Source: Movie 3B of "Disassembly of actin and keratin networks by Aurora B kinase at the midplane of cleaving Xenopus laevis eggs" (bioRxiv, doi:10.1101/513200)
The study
The authors use cell-free, actin-intact cytoplasmic extract from Xenopus laevis eggs, squashed in a layer about 20 µm thick between two coated coverslips, to study how the cytoplasm between microtubule asters is organised before cytokinesis. Calcium triggers exit from mitosis into interphase, and beads coated with anti-AURKA antibody act as microtubule organizing centers. The Chromosomal Passenger Complex (CPC) contains the kinase Aurora B.

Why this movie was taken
It is an untreated control reaction (no Aurora B inhibitor), paired with Movie 3A, which shows keratin and CPC. Here EB1-GFP (cyan) marks growing microtubule plus ends, and fluorescently labelled anti-INCENP antibody (red) marks the CPC; this antibody also promotes CPC activation. Keratin is not displayed. Single panel, probably wide-field with a 20x objective, as for the related figure. The label gives 8-48 min, with time zero normally when the reaction is squashed and warmed to 18-20 °C. There are 19 frames, about 2.2 min apart if evenly spaced. Scale bar 100 µm.

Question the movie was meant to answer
How do growing microtubule ends and the CPC signal change in distribution over time in a control reaction?

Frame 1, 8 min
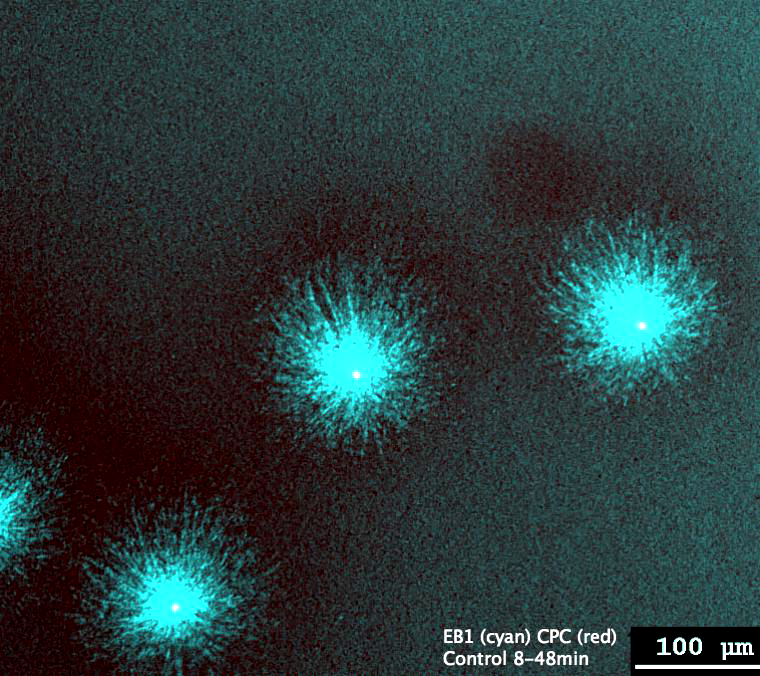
Undiluted frog egg cytoplasm is rebuilding its interphase microtubule arrays after calcium pushed it out of mitosis. Each anti-AURKA bead acts as an artificial centrosome, nucleating microtubules whose plus ends grow outward. EB1 binds only the growing tips, so its signal reports where polymerization is happening. In eggs, asters of this kind grow until they meet. Plus ends from opposite sides then overlap, and the CPC is recruited to that boundary, where Aurora B activity helps keep the asters apart and prepares the site for the furrow. The extract has no cortex or chromosomes between the beads, so this movie can test whether the CPC marks aster boundaries from cytoplasmic cues alone, and what happens to plus ends there.

At 8 min the three whole asters are still separate: their EB1-rich centers and radial comets reach about 70 to 80 µm from the beads, and tens of micrometers of comet-poor cytoplasm lie between them. A fourth aster, only partly in view, is already close to the lower whole aster, with comets nearly touching. The CPC is not enriched between the whole asters. In the narrow cleft between the partly visible and lower asters it shows at most a faint, broad rise, too diffuse to call a line. The bright bead spots include CPC-channel signal, but this could be antibody captured by the bead or bead fluorescence rather than localized CPC.

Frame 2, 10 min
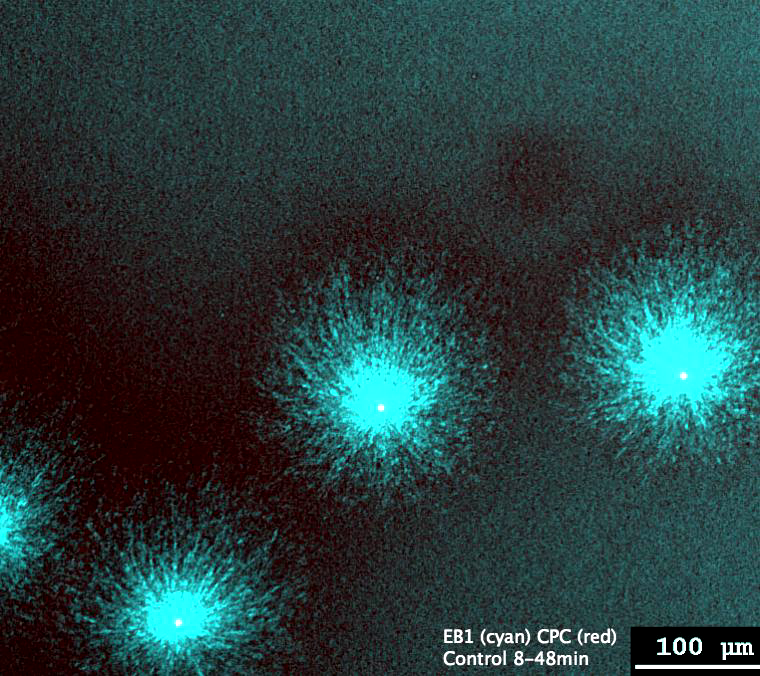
The asters keep expanding by plus-end polymerization, and the first pair to touch is already recruiting the CPC. EB1 comets now reach about 90 µm from the beads on most sides, up from about 70 to 80 µm, and nearer 120 µm toward the open cytoplasm above, so the edge advances at very roughly 10 to 15 µm/min depending on side. That is slower than the 20 µm/min or so measured for other egg-extract asters [PMC5207775]. Comets fill the whole outer zone rather than forming a single front. This fits plus ends at many distances from the bead, from staggered growth and probably from new nucleation within the aster, which is known in this extract.

The comet-poor cytoplasm between the central and right asters has narrowed to about 60 µm, even though their beads moved slightly apart, so growth rather than approach is closing it. All the beads shifted in broadly the same direction, but by roughly 10 to 50 µm depending on the aster, which suggests bulk flow of freshly squashed extract.

A faint but continuous CPC line now runs between the lower aster and the partly visible one, where their comets have just met. The whole asters, still apart, have no line between them. Recruitment therefore begins within about 2 min of contact, as expected if it needs plus ends from neighbors to meet.

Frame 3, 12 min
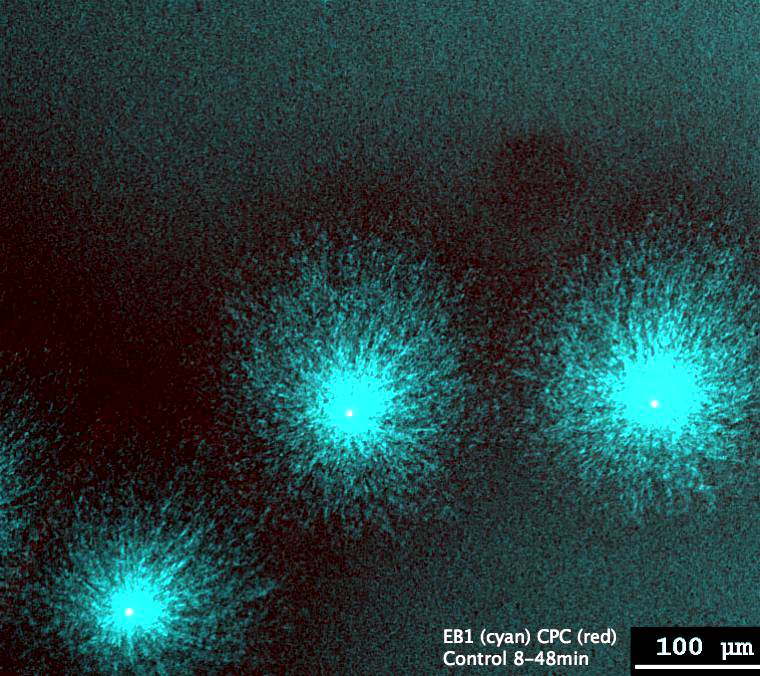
The CPC is now marking boundaries as soon as asters meet. The line between the lower aster and the partly visible one has strengthened and narrowed, and a second faint line has appeared between the lower and central asters, slightly nearer the central bead, just where their sparse outer comets begin to mix. The two lines converge toward the pocket between the asters without yet joining. The central and right asters, still separated by a comet-poor strip of about 40 µm, have no line yet. Recruitment thus follows contact pair by pair rather than switching on everywhere at once, which fits CPC loading onto newly formed antiparallel overlaps; local Aurora B activation probably reinforces it. The broad CPC tint in the remaining pockets coincides with weak EB1 background and does not show recruitment.

Growth elsewhere is still free. EB1 comets reach roughly 100 to 110 µm from the beads on most sides and about 150 µm toward the open cytoplasm above. The central and right beads stay about 240 µm apart, so polymerization is still what closes their gap. The beads drift another 25 to 40 µm with little change in nearest-neighbor spacing, which supports bulk flow over pulling between asters.

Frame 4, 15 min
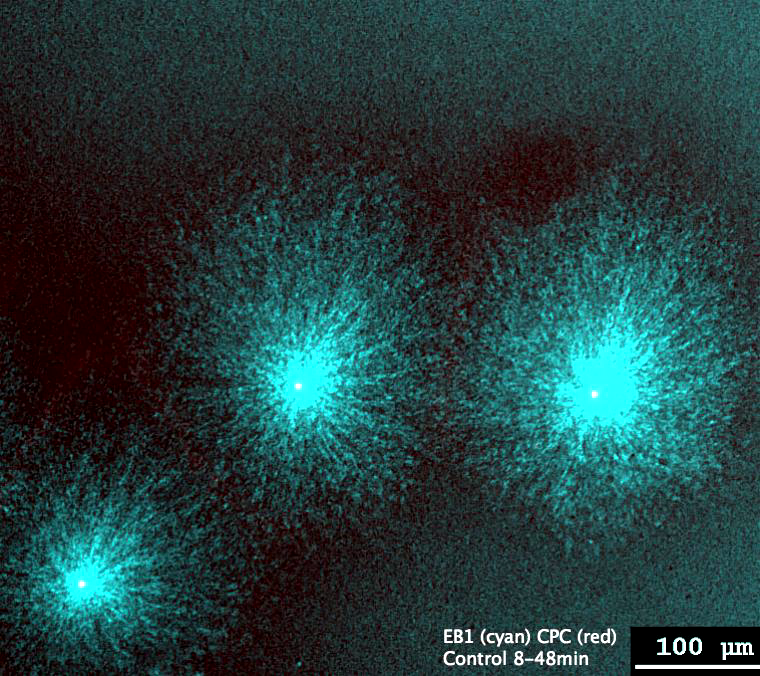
All three whole asters are now in contact with a neighbor, and the CPC draws a line at each contact. EB1 comets from the lower and central asters mingle across most of their gap, and a thin scatter of comets spans the strip between the central and right asters. A new, faint CPC line has formed in that strip, midway between the two beads, within about one frame interval of the comets bridging it. The lower-central line has strengthened and lengthened, and it meets the line bounding the partly visible aster in a peak between the asters. CPC loading therefore keeps pace with plus-end arrival, while comet-poor pockets keep only diffuse CPC.

All three beads drifted together by about 45 to 50 µm while nearest-neighbor spacing stayed near 240 µm, so plus-end growth closed the gaps during bulk flow. The comets reach roughly 110 to 130 µm on many sides, and close to 200 µm into the open cytoplasm above.

The saturated EB1 core has started to shrink around the central bead and barely around the right one, but not around the lower bead. Probably fewer plus ends now start near the central bead, or the expanding outer zone draws on a shared EB1 pool; bleaching alone should have dimmed all three.

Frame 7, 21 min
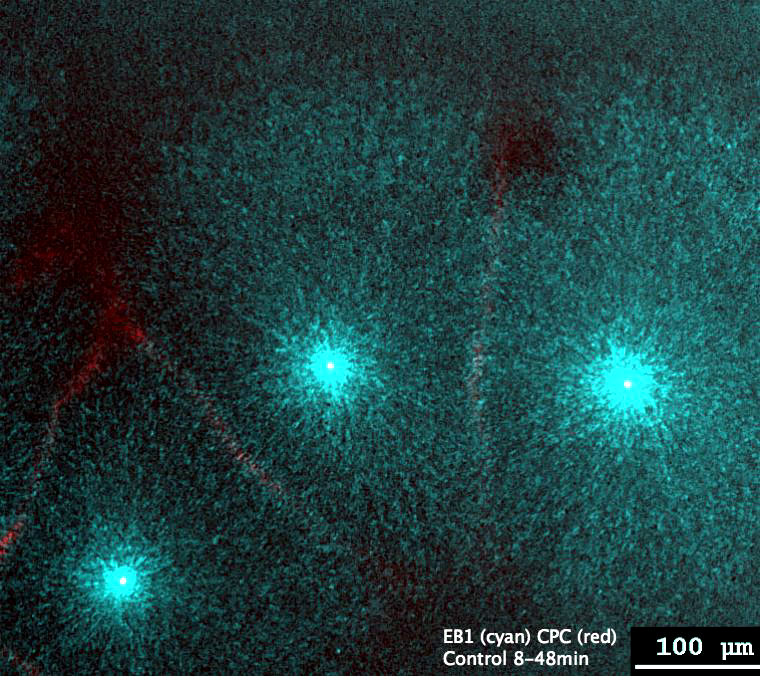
The CPC is consolidating on the boundaries between asters, without chromosomes or a cell cortex at these sites. The faint lines that appeared at first contact strengthen steadily through 17 and 19 min and are bright, narrow and nearly continuous by 21 min, so local accumulation goes on well after contact. It probably binds antiparallel overlaps, where clustering could reinforce Aurora B activation. Between the central and right beads the line runs almost midway, about 120 µm from each; the line between lower and central lies nearer the central bead. The third line, on the lower aster's outer side, is its boundary with the aster that was partly in view earlier and has since left the field.

The lines drift with the beads, whose spacing remains near 240 µm, so the CPC marks aster geometry rather than the coverslip.

EB1 comets now occupy most former gaps, while the bright cores have shrunk further. EB1 is not depleted on the CPC lines: its signal there is, if anything, about 20% higher than on either side. This fits plus ends from both asters overlapping at the boundary. The broader CPC signal near the junction is less specific.

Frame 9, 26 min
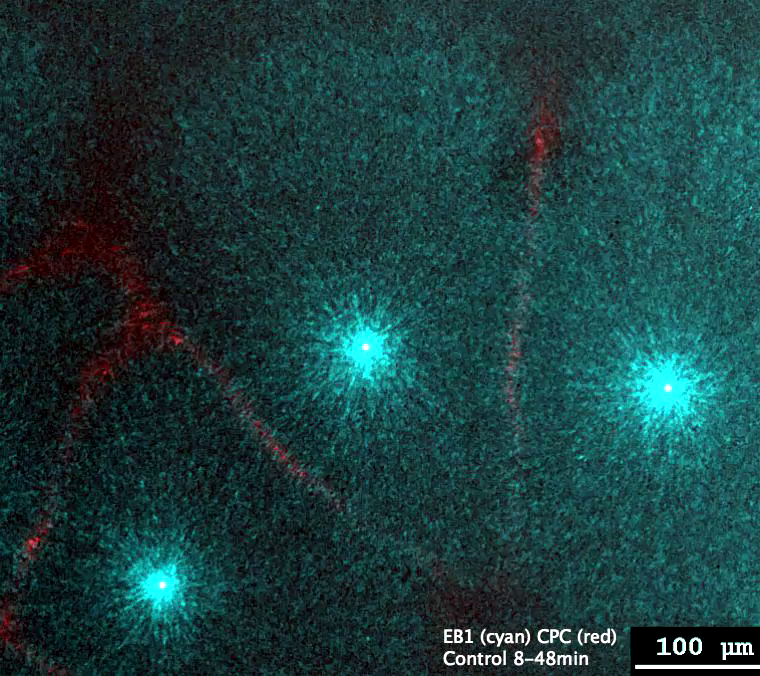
The asters are now sharpening their shared boundaries, as comets fill the last pockets and the CPC consolidates along the borders. At the outer end of the central-right boundary, a diffuse CPC patch has condensed into a compact, brighter line. The broad patch beyond the lower aster is resolving into branching bands. They enclose the territory of the aster now out of view, and the arch on its far side suggests another neighbor beyond it. This fits CPC loading onto newly formed antiparallel overlaps as plus ends arrive, with existing clusters probably recruiting and activating more CPC.

The lower-central line is more continuous and slightly longer, with a texture of short streaks, possibly CPC-coated bundles. Its position between the beads has barely changed, so neither aster is invading the other.

All beads still drift by just over 30 µm, but lower-central spacing has risen steadily from about 240 to 250 µm, and central-right only slightly. Forces on the asters could contribute, but uneven flow is also possible. The EB1 signal on the lines is still roughly 10 to 20% above its surroundings, slightly less than at 21 min, so no plus-end-free gap has opened.

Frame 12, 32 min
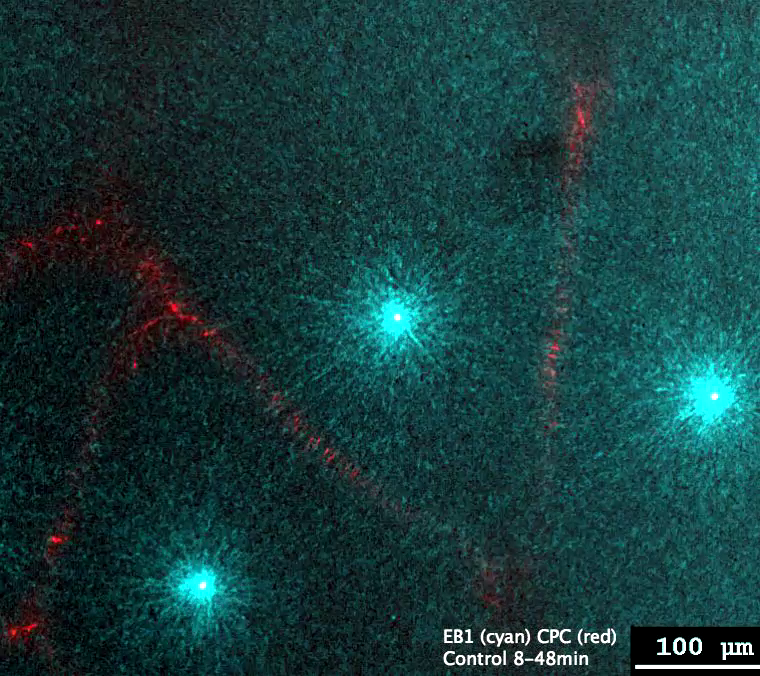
The CPC is reorganizing from nearly continuous bands into discrete clusters on the aster boundaries. The lower-central line and the middle of the central-right line now carry short, bright bars, mostly perpendicular to the boundary and so aligned with incoming microtubules. Antiparallel microtubules are probably coalescing into CPC-coated bundles, which crosslinkers could drive. At the left-hand junction, diffuse CPC has resolved into bright foci and thin branches, while the lower-central line lengthens toward a patch between the three asters, so boundary assembly is still spreading.

The central bead is moving away from both neighbors: each spacing rises steadily by about 15 to 20 µm, while lower-right spacing stays near 435 µm. Uniform drift cannot explain this. In similar actin-intact extract, asters separate away from CPC-positive boundaries through dynein and actomyosin forces together, and Aurora B inhibition stops the movement [PMC7759381]. Those forces are likely here, though this movie labels neither and shear flow remains possible. The lines persist between the beads, so the asters stay separate.

The slight EB1 excess on the CPC lines has disappeared even though the CPC is at least as strong as at 26 min on the central-right line. EB1 now runs level across the boundary without a gap, so fewer plus ends probably accumulate or cross there than earlier.

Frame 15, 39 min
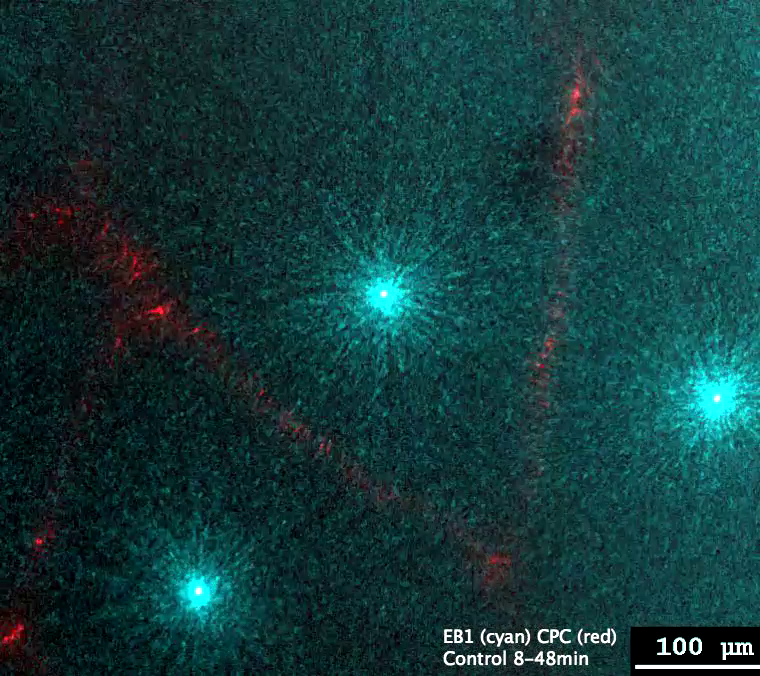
The asters keep separating while the CPC completes the boundary network between them. The central bead moves away from both neighbors, adding 15 to 18 µm to each spacing (now about 280 µm), while lower-right spacing grows only from about 436 to 442 µm. Both lines keep nearly the same proportional position between their beads, so microtubules on both sides probably still span the widening distance and neither aster invades the other. This fits dynein and actomyosin forces moving asters away from their boundaries; overlap pushing could add to it and shear flow is not excluded.

The CPC patch between the three asters condenses and joins the lower-central line, while a faint tail of the central-right line approaches it, completing most of a three-way junction.

The lower-central bars were longest and clearest near 35 min; by 39 min they are fewer within a more diffuse band. Bundling is therefore not a simple one-way consolidation; clusters probably turn over or rearrange. The lower aster's outer boundary also looks fainter and patchier. Radial EB1 streaks around the central bead lengthen, suggesting straighter or better aligned growth near it, but no clear plus-end-free gap opens at the boundaries.

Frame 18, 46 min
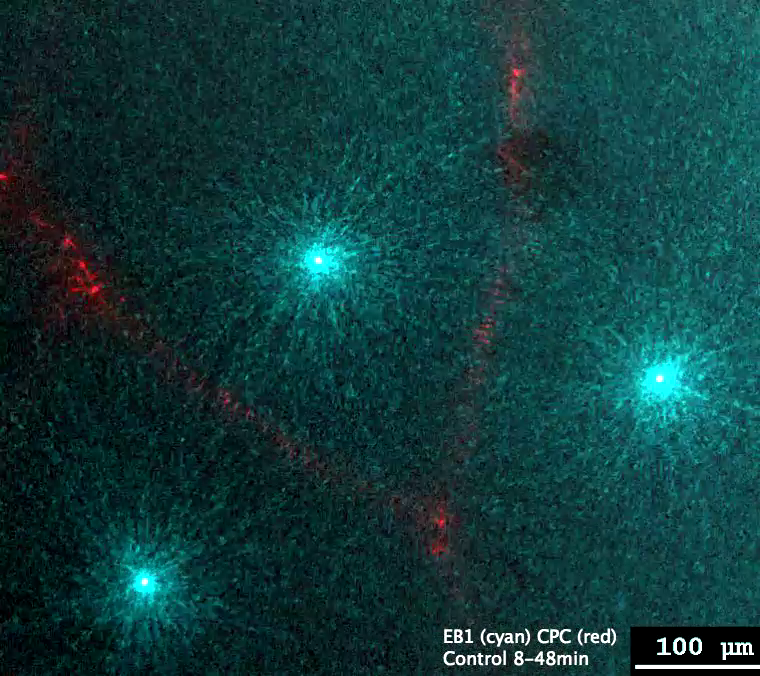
The boundary network is now nearly steady: the CPC remains between the asters as they separate. Both spacings from the central bead rise from about 280 to 290 µm, while lower-right spacing stays near 443 µm. Each line keeps its proportional position, so the boundary is probably remade continually by microtubules arriving from both sides. Dynein and actomyosin forces, overlap pushing and shear all remain possible.

The CPC at the three-way junction elongates, and a faint tail points between the lower and right asters, where the third boundary should form. The junction lies about 215 to 240 µm from all three beads, as expected if aster geometry places it. The central-right line keeps its ladder-like bars along the incoming microtubules, though they stand out less than at 32 to 35 min, and the patch left of the central aster condenses into foci. The lower aster's outer boundary has mostly drifted out of view.

EB1 comets still approach the lines; the dark patch stays fixed as the line passes it, so it is not a plus-end-free zone. Radial EB1 streaks closest to the central bead were strongest near 41 min, but farther out, around 70 to 90 µm, the radial order persists at 46 min. The inner aster therefore changes most, and lasting bundling is neither shown nor excluded.

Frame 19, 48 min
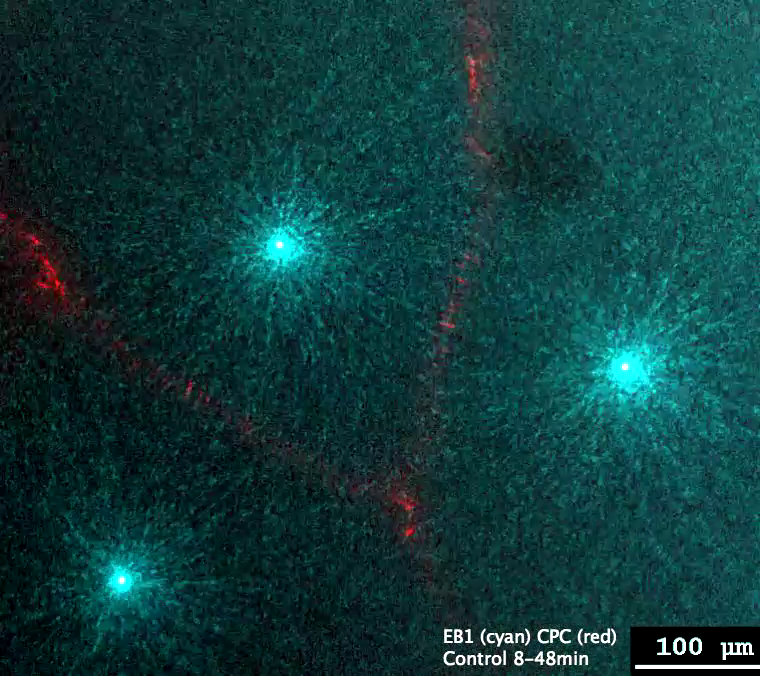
The asters have reached a persistent boundary state, with the CPC still holding its place between them while the cytoplasm drifts. The central bead gains another few micrometers from each neighbor (now just under 300 µm), and the lower-central line still crosses about 54% of the way from the lower bead. The lower bead moves only about 19 µm, against roughly 30 to 34 µm for the others, and lower-right spacing shrinks slightly. Uneven flow therefore probably contributes to the bead motion, although dynein and actomyosin forces or overlap pushing could add to it.

Short CPC bars on the central-right line persist across the boundary, consistent with CPC on bundled antiparallel microtubules. The three-way junction travels with the asters, while the third boundary remains a faint tail.

EB1 comets still fill the asters up to the lines, so plus-end growth continues without a resolved gap. In this control, CPC recruitment accompanied aster contact and lasted for more than 30 min without chromosomes or cortex at the boundaries; the movie alone cannot show that Aurora B maintains them.

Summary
Beads coated with anti-AURKA act as artificial centrosomes in interphase egg cytoplasm, growing asters whose polymerizing plus ends carry EB1. At 8 min three whole asters are separate and the CPC draws no line between them. Comets advance at roughly 10 to 15 µm/min, faster toward open cytoplasm, and neighbors meet pair by pair. The CPC follows the same order: a faint line appears by 10 min between the lower aster and one partly in view, by 12 min between the lower and central asters, and by 15 min between the central and right asters, each within about one frame interval of comets meeting. The lines then strengthen steadily to 21 min and beyond. This fits CPC loading onto newly formed antiparallel overlaps, with local Aurora B activation probably reinforcing it; the movie shows neither directly. From 26 to 39 min the lines lengthen and develop short transverse bars, and a three-way junction nears completion. Between about 21 and 48 min the central bead's spacing from each neighbor grows from about 240 to nearly 300 µm, yet the lines stay between the asters. Without chromosomes or cortex there, the cytoplasm partitions itself into persistent territories.

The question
EB1 changes from isolated radial arrays (8 min) to comets filling nearly all the cytoplasm (26 to 48 min), while the bright cores shrink. The CPC changes from mostly diffuse signal (8 min) to faint lines at the first contacts (10 to 15 min), then to bright narrow lines (21 and 26 min) and a connected network that persists and moves with the asters (39 and 48 min). The diffuse CPC signal inside the asters falls throughout, which recruitment and bleaching could both cause. At the boundaries, EB1 is about 20% above its surroundings at 21 min and level with them by 32 min, so plus ends probably overlap at first and then no longer accumulate. No EB1-free gap is resolved, and individual comets cannot be followed to see whether they stop or cross. This control alone does not show that Aurora B is required, and the anti-INCENP antibody may promote recruitment. In the study's inhibitor movie with labeled tubulin, from a different experiment, no CPC lines form between asters, which supports the requirement.

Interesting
1. The central bead moves sideways from the line joining its neighbors, whose mutual spacing varies only between about 425 and 450 µm. Its offset more than doubles between 12 and 48 min, toward the side where its comets had extended farthest. In similar extract, dynein and actomyosin both drive asters away from CPC-positive boundaries [PMC7759381]; overlap pushing or flow could also contribute. Confidence is high for the movement and low for the cause; inhibiting dynein and F-actin separately, with tracer particles to map flow, would test it.

2. CPC bars cross the boundaries along the incoming microtubules, and their prominence peaks near 32 to 35 min. They may be antiparallel bundles that assemble and turn over. Confidence is moderate; imaging tubulin with PRC1 or Kif4A at high resolution and photobleaching the CPC would test it.

3. The EB1 cores shrink as the asters fill the field. Nucleation near the beads may fall, or expanding asters may deplete a shared EB1 pool. Confidence is high for the dimming and low for the cause, since bleaching could contribute; counting comets, varying EB1 dose and reducing exposure would separate these.

